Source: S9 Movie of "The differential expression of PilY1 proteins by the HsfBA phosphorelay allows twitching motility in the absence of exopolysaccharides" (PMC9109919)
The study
The authors use genetic screens, gene expression measurements, colony motility assays and pilus imaging to test what the pilus proteins PilY1.1 and PilY1.3 and their regulator HsfBA do in twitching motility, the movement driven by type IV pili.

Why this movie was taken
It tests a strain that lacks PilY1.3 and carries PilY1.1 with one amino acid changed (D498A) in a putative calcium-binding site of its DUF4114 domain. The cells also make a variant of the major pilin, PilA D71C, whose cysteine is labelled with an Alexa Fluor 488 maleimide dye, so brightness reports labelled PilA. Live cells are on carboxymethylcellulose-coated glass in a microfluidic channel, imaged by TIRF, which lights only a thin layer near the glass. One greyscale panel, 13 frames. The caption says "5s time-lapse series"; whether this is the total length or the frame interval is unclear. No clock or scale bar is visible in the frames shown.

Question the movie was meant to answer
Where is labelled pilin seen in and around these cells, and does its arrangement change over time?

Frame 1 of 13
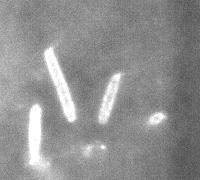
These are *Myxococcus xanthus* rods whose major pilin, PilA, carries a dye on its engineered cysteine. From other work, pilin subunits wait in the inner membrane, polar machines add them to the pilus base using the PilB ATPase, and PilT drives their removal (PMC11046646, PMC7541494). A pilus that extends, sticks and retracts pulls the cell forward. PilY1 and the minor pilins prime assembly and probably form an adhesive tip. In *M. xanthus* the PilY1.1 cluster or the PilY1.3 cluster alone is enough for pili and motility, and the PilY1.2 cluster was not detected in standard culture (PMC7541494). With PilY1.3 missing, assembly here therefore probably rests on PilY1.1 with its changed putative calcium site.

At this moment most labelled PilA is in the cell bodies. The two central rods are brighter along their edges than down the middle, as expected for pilin in the envelope, though saturation limits that reading. Faint wisps leave the upper poles of both and may be pili. The lower pole of the leftmost rod carries a diffuse fringe, possibly overlapping or moving pili, or shed material. The patches lying between cells could be detached pili or pilin debris, and the small ring-like oval could be a tilted cell touching the glass or a fragment. One frame cannot show whether any filament extends or retracts.

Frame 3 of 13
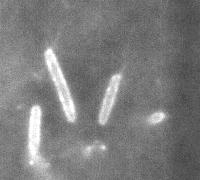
The right of the two central cells now shows a thin, straight filament leaving its upper pole, probably a type IV pilus, reaching about a cell width beyond the body where only a short wisp showed before. Either PilB-driven assembly lengthened it or an existing pilus swung into the thin lit layer; these frames cannot separate the two. The left central cell had a short bright stub at its upper pole midway through the interval; the pole is now rounded, with a faint streak still leaning beyond it much as at the start. Loss of the stub could be retraction, a pilus swinging out of the layer, or release.

None of the cells visibly moves, so any pilus activity has not yet produced a detectable pull. The haze above the glass fades, while labelled PilA in the bodies stays about as bright above that haze, so the cells keep their envelope pool; the clearer rims owe more to less haze and less saturation than to any shift of pilin. The patches between cells stay in place, as expected for pilin material stuck to the glass. The leftmost cell keeps its polar fringe, with a compact bright spot at the margin of the same pole.

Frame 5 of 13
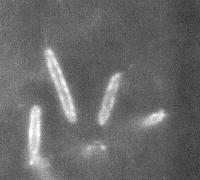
The small oval at the right is now better explained as a tilted cell than as a fragment. Its outer pole stays put while the lit part of the body lengthens by roughly a quarter toward the central cells into a short rod, and a haze beyond its inner end suggests more body just above the lit layer, so the cell is probably tipping closer to the glass. Retracting pili could pull a cell down this way, but no filament is seen doing so, and passive tipping or flow would look the same.

The right central cell changes its polar filament: midway two short lit pieces lie off the pole at different angles, one steep and one shallow, which may be two pili. Now a single faint piece lies between those angles, about one and a half cell widths out at its far end and separated from the pole by a dark gap. Pili lying only partly in the thin lit layer and swinging about their bases would fit, as would one pilus replacing another, or a released piece. The left central cell's faint polar streak has also changed angle. Neither of these cells is displaced, so this pilus activity still shows no productive pull.

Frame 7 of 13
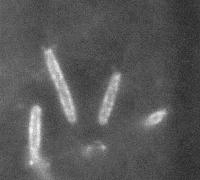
The left central cell now appears to hold more than one short pilus at its upper pole. Its single faint streak gives way to a broader wisp leaning to one side, then to two small wisps flanking the pole. Several pili sharing a pole would fit, as would one pilus swinging during the exposure. The right central cell's outlying filament is gone, leaving a short stub and then a faint wisp at a new angle. Both cells therefore still seem to display labelled pilin outside the body, but it stays short and close to the pole, and neither cell advances.

The tilted cell swings about its outer pole: its lit body turns several degrees steeper while that pole holds. The haze at its inner end shrinks, but the bright part of the body shortens only slightly, so it has paused or partly reversed its tipping toward the glass. It is more likely rocking about an attached pole, perhaps passively, than being drawn steadily down. The leftmost cell keeps its polar fringe. The patches between cells stay put, but their diffuse side loses about a quarter of its brightness while the compact spot loses less.

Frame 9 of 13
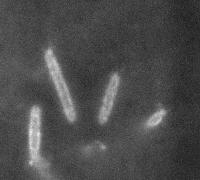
The two central cells still show pilin only close to their upper poles, with no long filament re-forming. On the left one, the paired wisps give way to a single bright point at the pole, about a third brighter than the body, and then to a tapered tip with a faint wisp beyond it. Pilin briefly gathered at the pole after retraction of one pilus, or two pili swinging together, would fit; the change does not prove PilT-driven retraction. The right one keeps barely detectable wisps, and neither cell advances.

The tilted cell pivots and rocks: midway its lit body turns about thirteen degrees steeper and shortens, then it lengthens again while staying steep, and the outer pole roughly holds throughout, supporting attachment there. A faint tuft now projects from that pole, possibly a pilus, but it is not seen pulling, so flow or Brownian rocking could still turn the cell. Its rim stays brighter than its centre, as expected for PilA in the envelope.

The patch between the cells fades unevenly, its diffuse side more than its compact spot. Besides bleaching, part of this probable pilin debris may be lifting off the glass. The leftmost cell's polar fringe persists.

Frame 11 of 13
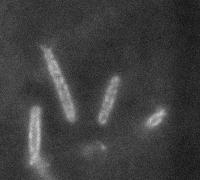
The tilted cell carries several pili at its attached outer pole, which makes the earlier tuft more convincing as pili. Midway through the interval at least two thin filaments splay from that pole, the longest reaching a little over a cell width, and by the end they are gone and only a haze remains. The lit body also swings slightly shallower and back over the same steps. Rocking that carries the pole and its pili through the thin lit layer could explain this, as could pili swinging in flow. Extension followed by PilT-driven retraction is possible, but no filament is seen shortening, and the pole makes no clear advance.

The left central cell shows faint wisps splayed to both sides of its upper pole midway, then a short, tapered one leaning away from its right neighbour, again consistent with several pili or one changing angle. The right central cell now shows no clear filament, and the lit edge of its upper pole has drawn back slightly while its lower pole stays put. That pole may be losing its last short pili from view or lifting a little from the glass. This strain therefore still displays pili on some poles, without a visible productive pull. The leftmost cell's fringe and the stuck patch persist.

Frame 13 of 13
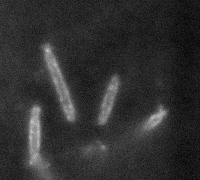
The left central cell now concentrates labelled PilA at its upper pole. The leaning wisp gives way to a bright spot about one and a half times as bright as the body, with short wisps around it. The spot is still there at similar strength in the last frame, and the lit tip now reaches up to half a cell width beyond the earlier outline while the body itself has not moved. Short pili overlapping or pointing along the line of sight would explain this and the longer tip; pilin returning to the membrane after retraction could add to the spot, but no filament is seen shortening into it.

The tilted cell lowers more of its body toward the glass: its lit part lengthens and the haze beyond its inner end stretches toward the stuck patch, while the outer pole holds. This supports a longer cell rocking about an attached pole. That pole again shows short filaments at changing angles, probably pili.

The right central cell still shows no clear filament, and its upper pole is no longer brighter than its body. Over the movie, these cells keep most pilin in the envelope and display changing pili at some poles, without visible advance. So short a series cannot establish whether they can twitch.

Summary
These *M. xanthus* cells store PilA in their envelope and can assemble it into polar pili. From other work, PilB drives extension and PilT drives retraction, which pulls the cell forward when the pilus tip adheres. The 13 frames most likely span about 60 s at 5 s per frame: the paper's S1 movie, captioned "30 sec time-lapse series", has a clock that advances 30 s per frame.

Most labelled PilA stays in the cell bodies, often brighter at the rims. In frames 3–5 the right central cell displays thin filaments reaching one to one and a half cell widths, at changing angles; by frame 11 none is clear and its lit upper pole has drawn back slightly. The left central cell shows changing short wisps at its upper pole, a passing bright point at frame 8, and a bright polar spot in frames 12–13. The tilted cell rocks about its outer pole and turns steeper overall, showing least body in frames 1–3 and 8 and most in frame 13. That pole displays splayed filaments in frame 10. The bodies of the three flat-lying cells shift by no more than about a tenth of a cell width.

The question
The movie answers partly. Labelled pilin is mainly in the cell envelope (clearest in frames 5 and 11), in short filaments at some poles (frames 3–7 and 10–13), and in material stuck to the glass (all frames). Its arrangement does change: polar filaments appear, change angle and disappear. The haze around the cells fades by about two thirds, but the body pool loses at most about a quarter above that haze, probably by bleaching. The strain therefore probably still assembles some pili. The frames do not show whether filaments extend and retract or move through the lit layer.

Wild-type (S7) and ΔpilY1.1 (S8) movies give a comparison. Some of their poles keep a compact PilA cluster about twice as bright as the body, and cells advance by a quarter to most of a body length. Here a polar cluster is weaker and brief, and no cell advances, like the stationary ΔpilT cells (S10). With a few cells per strain, and no strain here that only lacks PilY1.3, this cannot assign the difference to D498A.

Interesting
1. Both central cells show filaments at only one pole, leaving the other bare. This could reflect the unipolar pilus assembly known in this species (PMC7519303). Moderately sure, because pili above the lit layer would be missed. Test: co-image a tagged PilB or PilQ, and image deeper.

2. The tilted cell rocks about a pole that probably bears pili. Those pili might tether it without moving it forward, but body adhesion or flow could do the same. Low confidence. Test: compare rocking in cells lacking PilA or PilT, with flow stopped.

3. The leftmost cell keeps a broad fringe at its lower pole throughout, trailing away from the body, and a compact bright spot at that pole's margin. The fringe could be bundled pili, shed pilin or envelope, or another cell mostly above the lit layer; the spot could be a polar pilin cluster or attached debris. I cannot choose. Test: add a membrane dye, image in widefield and by electron microscopy, and label a strain that cannot assemble pili.

